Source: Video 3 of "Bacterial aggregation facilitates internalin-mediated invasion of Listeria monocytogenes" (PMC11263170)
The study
The authors use live-cell microscopy to follow the bacterium L. monocytogenes with human cells in culture, and test how bacterial behaviour outside host cells relates to invasion.

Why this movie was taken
It tests the effect of medium alone, with no host cells in the dish. Bacteria (EGDe::InlAm background, 1.0 x 10^7) were placed in spent medium, that is, serum-free medium collected from HeLa cell cultures, at 37°C for 2 h. A companion movie uses fresh medium. Red is dsRed, made constitutively from a plasmid. Green is GFP driven by the actA promoter, a reporter of virulence gene expression controlled by the regulator PrfA; red and green together look yellow. Grey is brightfield. Single panel, confocal; the methods give z-stacks of 4 slices, taken every 15 s. The printed clock runs from 6.00 to 117.77 min in the usable frames. Scale bar 10 µm. A player control bar that appears in some frames is not part of the data.

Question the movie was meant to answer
How do the bacteria behave in medium conditioned by host cells, in their arrangement and in their reporter signal, and does either change over time?

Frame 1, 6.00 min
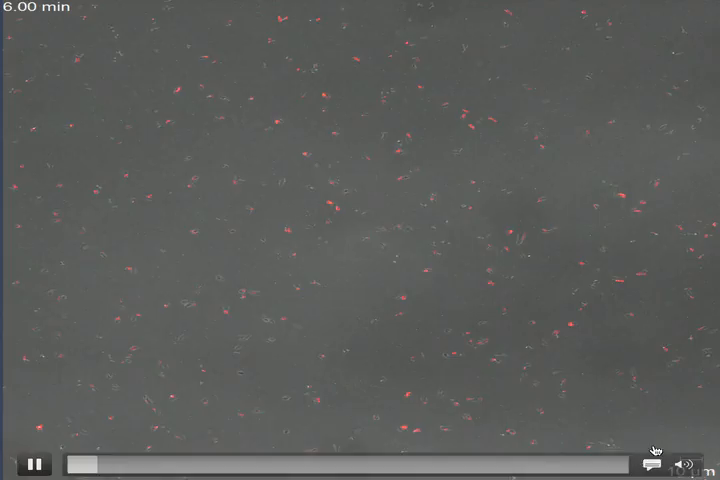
The players here are *Listeria monocytogenes* rods alone in medium that HeLa cells have already used, so any response must come from the bacteria and what the host cells removed or released. The strain carries InlAm, a modified form of the invasion protein internalin A, but there is no host receptor here to bind. From other work, PrfA controls the main virulence genes: warmth at 37°C allows its mRNA to be translated, and glutathione fully activates the protein. The *actA* promoter normally fires strongly only in the host cytosol, where ActA drives actin-based movement. The experiment asks whether conditioned medium alone can switch on this promoter or make bacteria gather; depleted sugars, changed peptides or secreted host factors could all plausibly contribute.

At 6 min the population is dispersed: most bacteria lie as single short rods, with a few close pairs that may be dividing or merely adjacent, and no sizeable clusters. dsRed marks many cells at uneven strength, while other rods appear only in brightfield, probably because they differ in plasmid content or expression, or lie out of focus. The *actA* reporter is not clearly detectable, so this is a largely uninduced starting state, though GFP would lag promoter activation.

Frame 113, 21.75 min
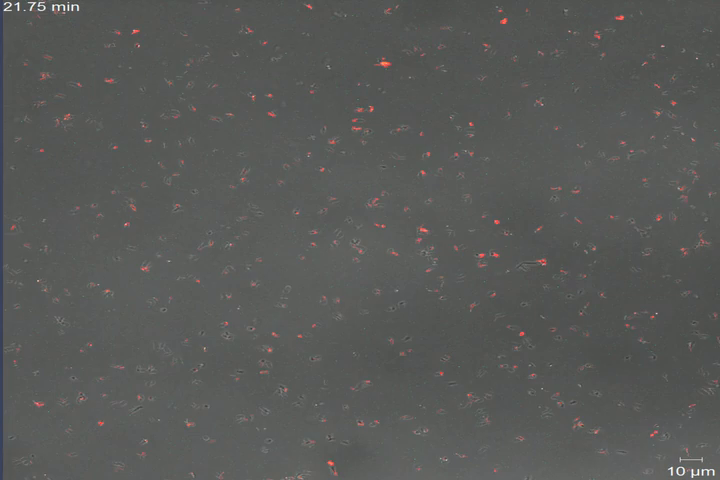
The bacteria are accumulating at the imaged plane and starting to meet, but they have not built sizeable aggregates. More rods are visible than at 6 min, both dsRed-bright and brightfield-only, and the rise is gradual. *Listeria* usually needs well over 15 min to double, so settling from suspension probably explains most of it, with division adding little.

Individual rods do not hold their places between time points, so most are not firmly attached. From other work, this species largely represses flagella at 37°C, so Brownian motion and fluid drift are likelier than swimming, though these frames cannot exclude it. More bacteria now lie in pairs or loose groups of a few cells, and some dsRed-bright spots look like compact doublets. Crowding alone would raise such encounters; adhesion would require groups that persist and grow.

The *actA* reporter remains near undetectable. An occasional rod hints at GFP overlapping dsRed, but similar rods were present at the start, so there is no population-wide PrfA response yet.

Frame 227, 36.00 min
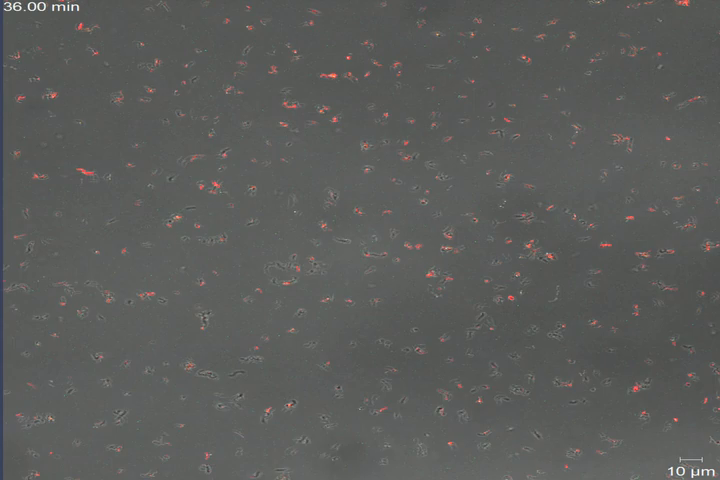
The bacteria are shifting from isolated rods and pairs toward small multicellular groups. At 36 min more rods lie side by side, end to end or in short curved strings of several cells, while many singles remain between them. The change is gradual, and most rods and groups still cannot be matched from one time point to the next, so many contacts are probably brief or the groups drift. One elongated group with a dsRed-bright end seems to stay in roughly the same place while changing shape and neighbours, the first hint that some cells hold together.

Continued settling raises encounters, and by now division without full separation could add pairs and short chains. Surface adhesion is possible, but nothing here identifies a molecule or shows that the spent medium causes it.

The *actA* reporter is still weak: a few grouped rods look faintly GFP-positive over dsRed, but most do not. PrfA activity may be rising in a minority, though this is barely above the variation between time points.

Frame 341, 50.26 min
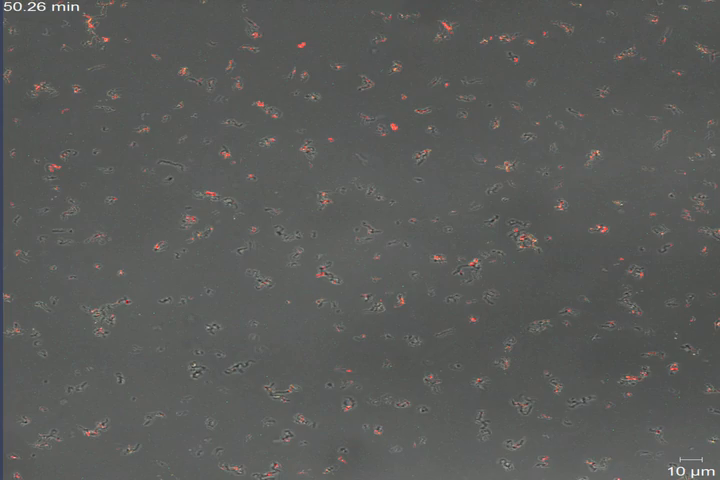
The bacteria are now aggregating: small groups are merging into clusters of several to perhaps a dozen or more rods, and the spaces between them are opening as there are fewer lone cells. Settling or division alone would add rods without clearing those gaps, so collision followed by retention now explains the pattern better. The strongest evidence is a pair of neighbouring groups right of centre. From about 43 min they stay recognisable while changing shape, and one contracts from a loose string of cells into a compact, branching cluster. Many other groups still shift or cannot be followed, so binding is probably weak or the clusters are not fixed to the dish.

Clusters mix dsRed-bright and brightfield-only rods, so joining does not depend on visible dsRed. What holds them is unknown; surface proteins, including ActA (which promotes aggregation in other work), are candidates.

The *actA* reporter looks slightly clearer over dsRed in a few clusters, but remains weak and patchy. Clustering is therefore more evident than any population-wide PrfA response.

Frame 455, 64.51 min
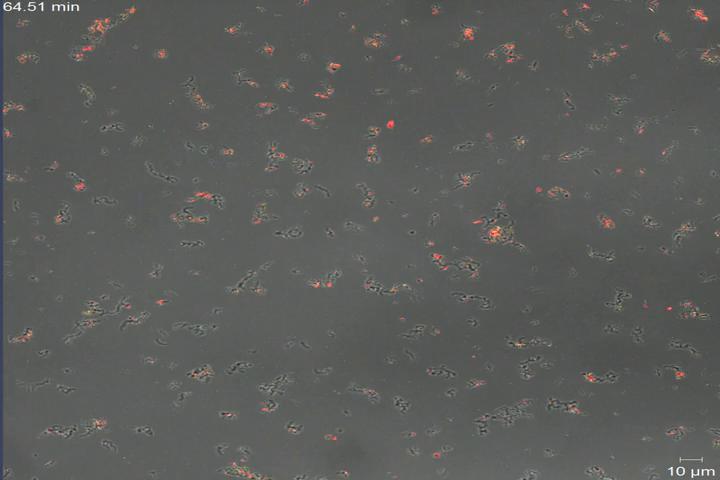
The bacteria have moved into cluster-cluster aggregation: existing groups now join one another, leaving fewer, larger assemblies with wider clearings, though singles and small groups remain. Many aggregates are open, branched strings of rods rather than compact balls. That suggests cells stick where they first touch and rearrange little, although incomplete separation after division could lengthen some strings.

The neighbouring pair right of centre supports real cohesion. One aggregate compacts by about 55 min, then gains branches of mostly dsRed-dim rods around its dsRed-bright core. Its neighbour becomes two clumps joined by a bridge of rods by 57 min and keeps that form to 64.5 min. Both remain recognisable while smaller groups move or change, so larger aggregates are more stable, through multiple contacts, slower diffusion or perhaps surface attachment.

*actA*-reporter overlap is clearer in that core from about 59 min, possibly reflecting local PrfA activity, but stacked cells would also strengthen the signal. Most bacteria remain weak, so aggregation still outpaces detectable induction.

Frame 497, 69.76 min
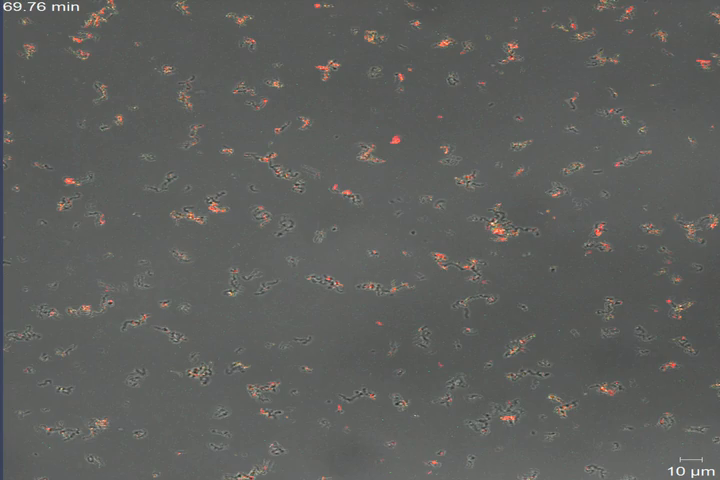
The bacteria keep growing their aggregates by fusing whole groups, and this interval shows that not every contact holds. Left of centre, a branched group with dsRed-bright rods and a mostly dsRed-dim neighbour close the gap between them over about four minutes, joining into one continuous string by 68 min that remains stretched out at 69.76 min. Just below, two other groups come into near contact at 67–68 min, then lie apart again. Adhesion therefore probably depends on which surfaces meet and how many contacts form, although fluid drift or different depths could also separate groups.

Other clusters turn and bend while remaining recognisable, as expected of flexible, loosely tethered assemblies. The large dsRed-bright aggregate right of centre stays in place and extends a side arm, and its bridged neighbour persists, supporting stable cohesion or surface attachment.

The *actA* reporter rises in clusters across the field, even among cells of equal dsRed brightness, so stacking alone does not explain it and PrfA-dependent output is probably increasing. dsRed also brightens in these minutes, so a small change of focus could add to the step. Induction remains uneven between and within clusters.

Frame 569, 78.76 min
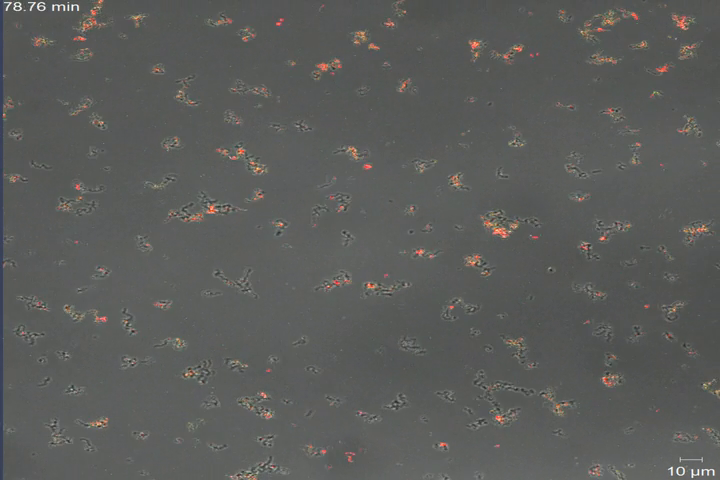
The bacteria continue cluster-cluster aggregation, as a balance of joining, rearranging and breaking. Left of centre, two groups that lay close together join by about 72 min, and a third swings in beside them by 75 min, making one long branched assembly. The string just above it shortens. Farther down, two separate groups join at about 77 min into a V, while another pair lower still joins by 71 min and stays together. Rearranging after contact probably lets flexible strings gain extra cell-cell bonds, making them harder to separate.

Weak links still fail: the bridge in the neighbour of the large dsRed-bright aggregate parts between 72.8 and 73.5 min, and its two clumps stay apart, so that single-file link was weaker than its long persistence suggested. A small dsRed-bright body also touches the underside of the branched assembly at about 72 min, then leaves. Drift probably pulls apart thin contacts, while the large aggregate's multiply bonded core holds.

The *actA* reporter keeps rising slowly in clusters at equal dsRed brightness, though unevenly. PrfA-dependent output is therefore probably increasing while the aggregates grow, which does not show that one causes the other.

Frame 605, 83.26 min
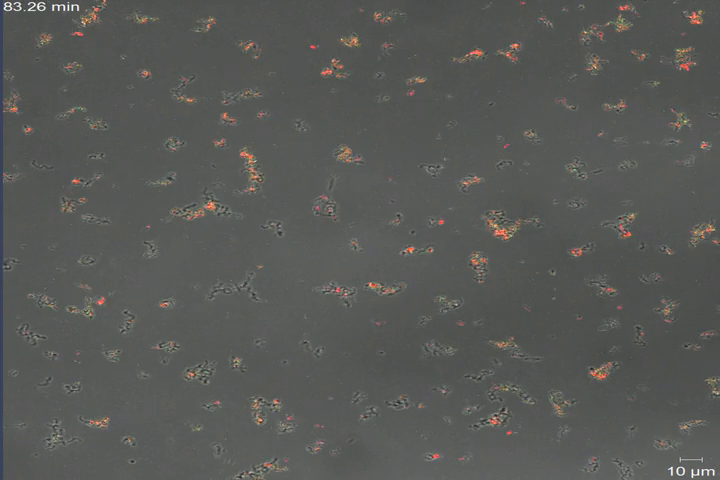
The bacteria continue to remodel aggregates more than they add to them. Left of centre, the dsRed-bright string above the long branched assembly swings upright as a hinged whole. Meanwhile a small dsRed-bright group drifts onto the assembly's trailing end by 81.8 min, lets go by 82.5 min and lies just below the string, so it tries one partner and then meets another within about two minutes. Single contacts at the tip of a tail are probably too few to hold it. Farther down, the V takes in a small neighbouring group and persists, and near the centre two small groups close into a ring-like clump with a tail.

To the right of the large dsRed-bright aggregate, a branched group draws in dsRed-bright cells within a minute and stays Y-shaped. In contrast, a bright body appears beside the large aggregate's arm at about 80 min but does not stay. Above, a small cluster and a lone rod beside it hold position while neighbours drift, suggesting some bacteria are attached to the dish.

The *actA* reporter is clearest in one cluster toward the right edge, and across clusters it rises further at equal dsRed brightness, still unevenly.

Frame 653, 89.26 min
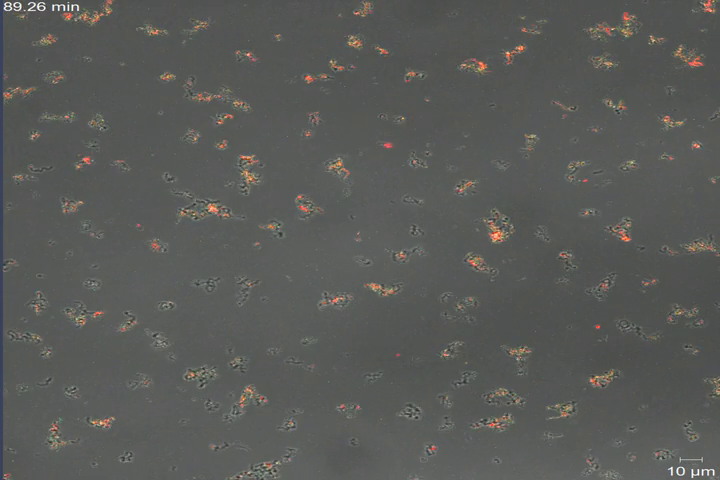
The bacteria keep exchanging parts between aggregates. Near the centre, the tail of the ring-like clump comes free by 84 min, drifts as an intact string of rods, and by 85.5 min hangs from the dsRed-bright cluster above. It is still there at 88.5 min and dims at 89.3 min, probably tilting out of focus. Bonds within the string therefore outlast its link to either clump, possibly because its cells divided without fully separating or have more contacts.

Higher on the left, two elongated groups meet end to end by about 86 min and stay joined. Below, the V has separated into two groups by 85.5 min, so its persistence was only temporary. The dsRed-bright string near the long branched assembly folds up without fusing. The large dsRed-bright aggregate loses its side arm: the arm breaks off at its narrow base by 85.5 min and drifts away as one piece, while the core holds.

Overall, weak reversible adhesion still fits best, failing at thin necks. The *actA* reporter rises again in clusters at equal dsRed brightness, so PrfA-dependent output probably continues to climb, unevenly.

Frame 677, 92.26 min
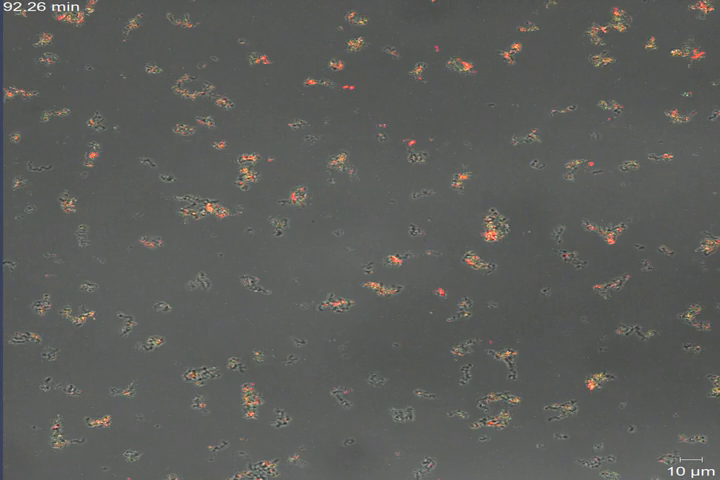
The aggregates are mainly changing shape, with little net growth over these three minutes. In the lower left, an inverted-V group draws in by 90 min and stays a compact column. To the right of the large dsRed-bright aggregate, the Y-shaped group opens out again into two wide arms. The elongated assembly higher on the left curls into an open arc with its end clump hanging from a thin neck, so that end-to-end join is probably a weak hinge. Just below it, two neighbouring groups touch at about 91 min and part by 92.3 min. Brownian bending and drift acting on flexible cell-cell contacts would explain these changes without active bacterial movement.

Near the centre, the string hanging from the dsRed-bright cluster shortens and dims but stays attached, so it is folding or tilting. A bright body sits beside a mostly dsRed-dim cluster from 91.5 min, too briefly to show adhesion. The large aggregate's core holds.

dsRed patches shift within tumbling clusters too quickly for new protein to explain. The *actA* reporter edges up in clusters at equal dsRed brightness; the step is small but continues the earlier climb.

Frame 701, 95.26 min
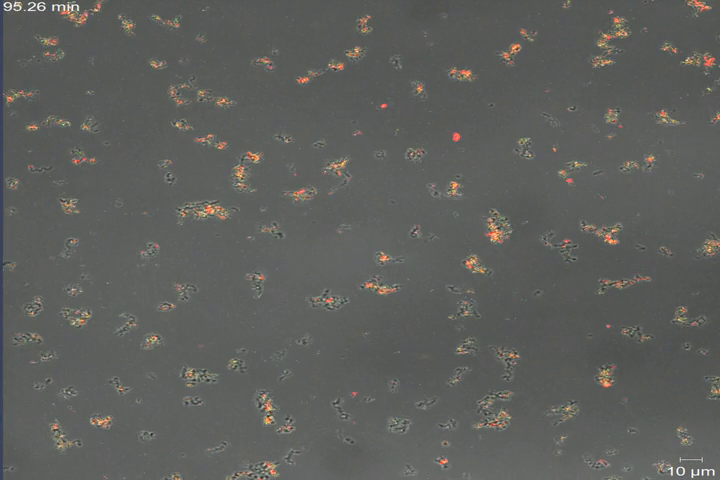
The bacteria are still swapping and refolding links, with little net growth in their aggregates. Near the centre, the string of rods below the dsRed-bright cluster unfolds and hangs at full length by 94.5–95.3 min, so its attachment has held through about ten minutes of bending. Nearby, the bright body beside a mostly dsRed-dim cluster is still there at 93 min and gone by 93.8 min while the cluster stays, a failed encounter.

Left of centre, the long branched assembly draws its branches into a denser bar, which could add contacts, though similar folding has reversed before. To the right of the large dsRed-bright aggregate, two separate groups now meet in a bent string. Higher up, a dsRed-bright group's tail swings to reach its neighbour. Both links are too recent to count as lasting adhesion.

The *actA* reporter continues to brighten in clusters at equal dsRed brightness, so PrfA-dependent output probably rises while this turnover goes on. It remains uneven, and the loose dsRed-bright bodies show no comparable GFP.

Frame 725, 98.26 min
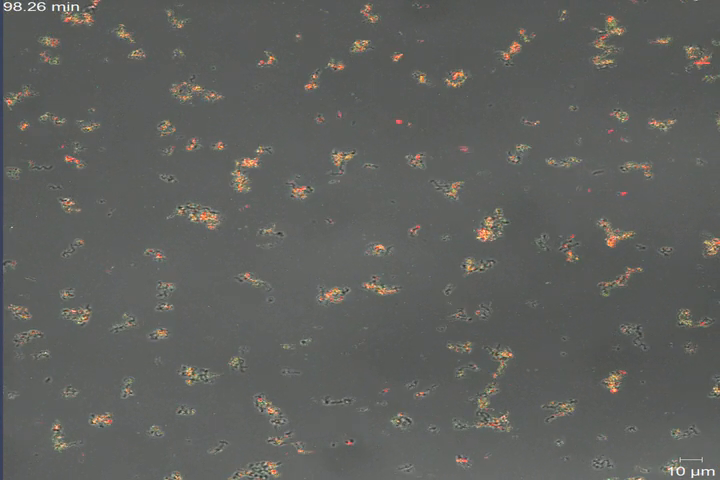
The bacteria are still making links between clusters and losing others, and the most recent contacts are proving the weakest. To the right of the large dsRed-bright aggregate, the bent string formed by two groups has separated again. Higher up, the tail that reached a neighbouring cluster moves in and out of contact without a convincing join. In contrast, near the bottom right of centre, a branched group and the larger one below it draw together by about 98 min and form one tall, jointed column, still too new to call stable.

Higher on the left, the open arc has closed and its end clump lies against it, which fits reversible adhesion within a flexible group. Near the centre, the string under the dsRed-bright cluster curls up beneath it without coming away. Small dsRed-bright bodies appear and vanish in the clearings without joining, so some cells remain loose and mobile.

The *actA* reporter shows one of its clearer gains, brightening in most clusters at equal dsRed brightness. Because GFP matures slowly, this probably reports promoter activity that began well before these particular contacts formed.

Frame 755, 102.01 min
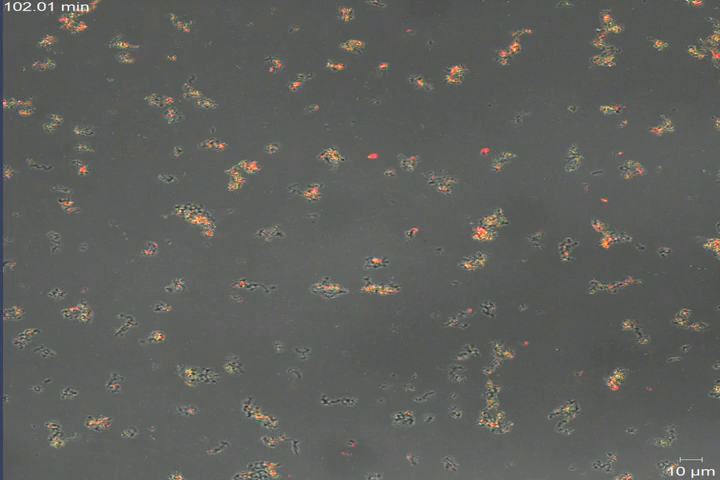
The bacteria are still trading partners, with contacts opening and forming within minutes. Higher on the left, the closed arc opens and splits by about 101 min. Its left-hand part ends beside the compact cluster below, while the rest remains a short string, so the arc's closure was another temporary hold. Just below, two small dsRed-bright groups draw together by 101 min and look joined at 102 min, too recent to call lasting.

Near the centre, the string curled beneath the dsRed-bright cluster folds into a compact, star-like clump. The long assembly left of centre bends at one end but stays dense, so multiple contacts probably hold it while thin links fail. The tall column near the bottom right of centre is losing its upper joint, which now shows a gap.

A dsRed-bright body lies near a small cluster without clearly joining it. *actA*-reporter overlap remains patchy, so this turnover brings no visible population-wide change in PrfA output.

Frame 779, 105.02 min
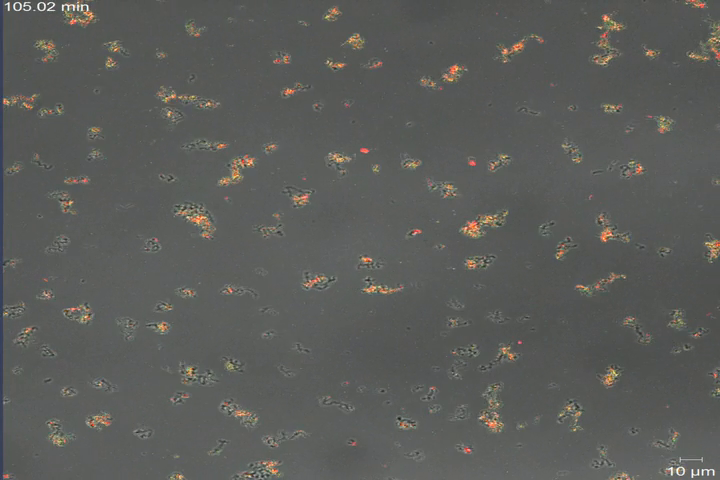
The bacteria are still exchanging links, and this interval shows partners re-forming bonds they had just lost. Higher on the left, the split arc's pieces meet again by about 103.5 min as a nearly straight string that persists to 105 min. Near the centre, the star-like clump lets its string of rods hang out again by 103.5 min, so that compaction was another reversible fold. The upper group of the tall column near the bottom right of centre has swung clear, confirming that this joint failed. Higher up, two neighbouring clusters touch at about 104.3 min and part within a minute.

The dense assembly left of centre and the large dsRed-bright aggregate's core hold, though the latter turns, again favouring multiple contacts for durability.

A dsRed-bright body near the centre passes the star-like clump without joining; it briefly appears double, probably one moving cell caught twice across the z-stack rather than a division. *actA*-reporter overlap remains patchy, with no clear rise.

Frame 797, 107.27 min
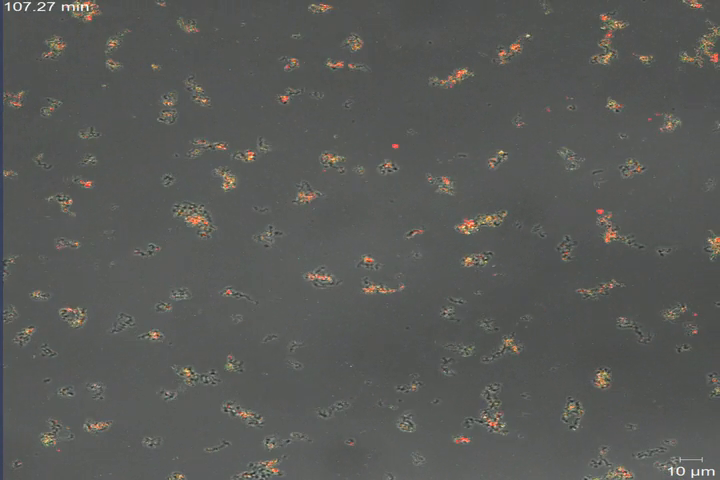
The bacteria are still exchanging partners, and the same sites keep joining and parting. Higher on the left, the straight string re-formed from the split arc breaks again by about 105.8 min, and its left-hand part again settles against the compact cluster below. That point is probably a recurring weak hinge. Higher up, the two clusters that touched and parted at about 104.3 min meet again by 105.8 min and stay as one elongated group through 107.3 min, so repeated collisions may eventually find a better-bonded arrangement.

Left of centre, a dsRed-bright clump divides in two by 105.8 min at the narrow waist where its halves had been hinged, another sign that few-cell contacts are where assemblies fail. The star-like clump has drawn in most of its string again. The dense assembly nearby and the large aggregate's core hold.

A dsRed-bright body beside the cluster to the right of the large aggregate arrived too recently to count as bound. *actA*-reporter overlap stays patchy, without a clear rise over these two minutes.

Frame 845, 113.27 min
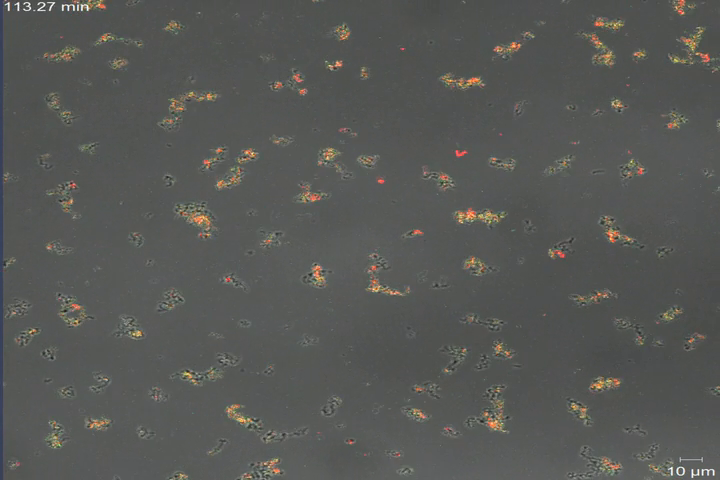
The bacteria gain some net aggregation again, as several neighbouring groups join over these six minutes and stay together, although weaker links still fail. Upper left, a string of rods swings over to an adjacent cluster by 108 min, and the two remain one arched assembly through 113.3 min. Lower on the left, two pairs of mostly dsRed-dim clumps also merge. Just below centre, a small dsRed-bright group drifts beside its neighbour from about 110 min, then meets it as an L, too recent to call bound. The large dsRed-bright aggregate straightens without breaking.

The dsRed-bright body beside the cluster to its right leaves, another failed encounter. A loose V-shaped dsRed-bright body is probably a hinged pair of cells, but cannot be securely traced.

The *actA* reporter climbs again in clusters after about nine flat minutes, including among cells of equal dsRed brightness, so stacked cells are an unlikely sole cause. PrfA-dependent output is probably still rising, while the small remaining bodies stay near background.

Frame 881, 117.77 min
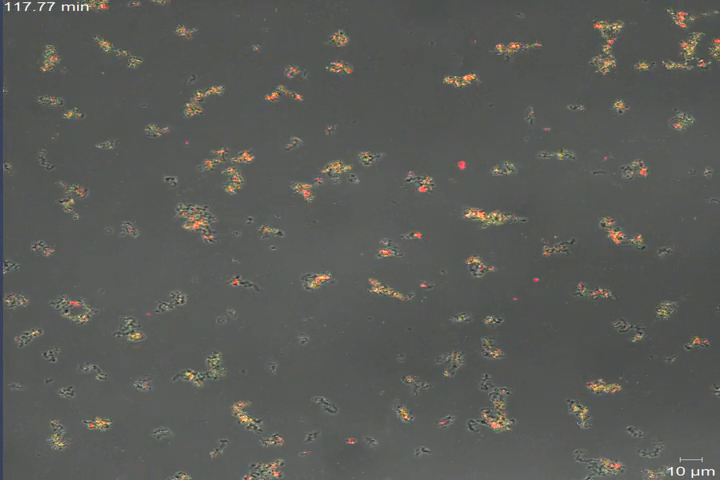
The bacteria end the two-hour record as a clustered population still exchanging links. Just below centre, the L opens by about 114 min: its upper group becomes a compact clump and its lower group a separate bar, so that contact failed. In contrast, neighbouring groups in the upper right close into one tall column by about 115 min and hold it, and a dsRed-dim clump in the lower left joins a branched group and stays. The star-like clump stretches toward its neighbour at about 116 min, then remains apart. Weak adhesion strengthened by multiple contacts still fits best.

The *actA* reporter rises slightly further in clusters and is now far more widespread than at 6 min. Loose dsRed-bright bodies show no obvious GFP although equally dsRed-bright cells in clusters do, so reporter output differs among cells and not only because clusters stack. Aggregation therefore needs no host cells in the dish, although products they left in the medium, or nutrients they removed, could still be required.

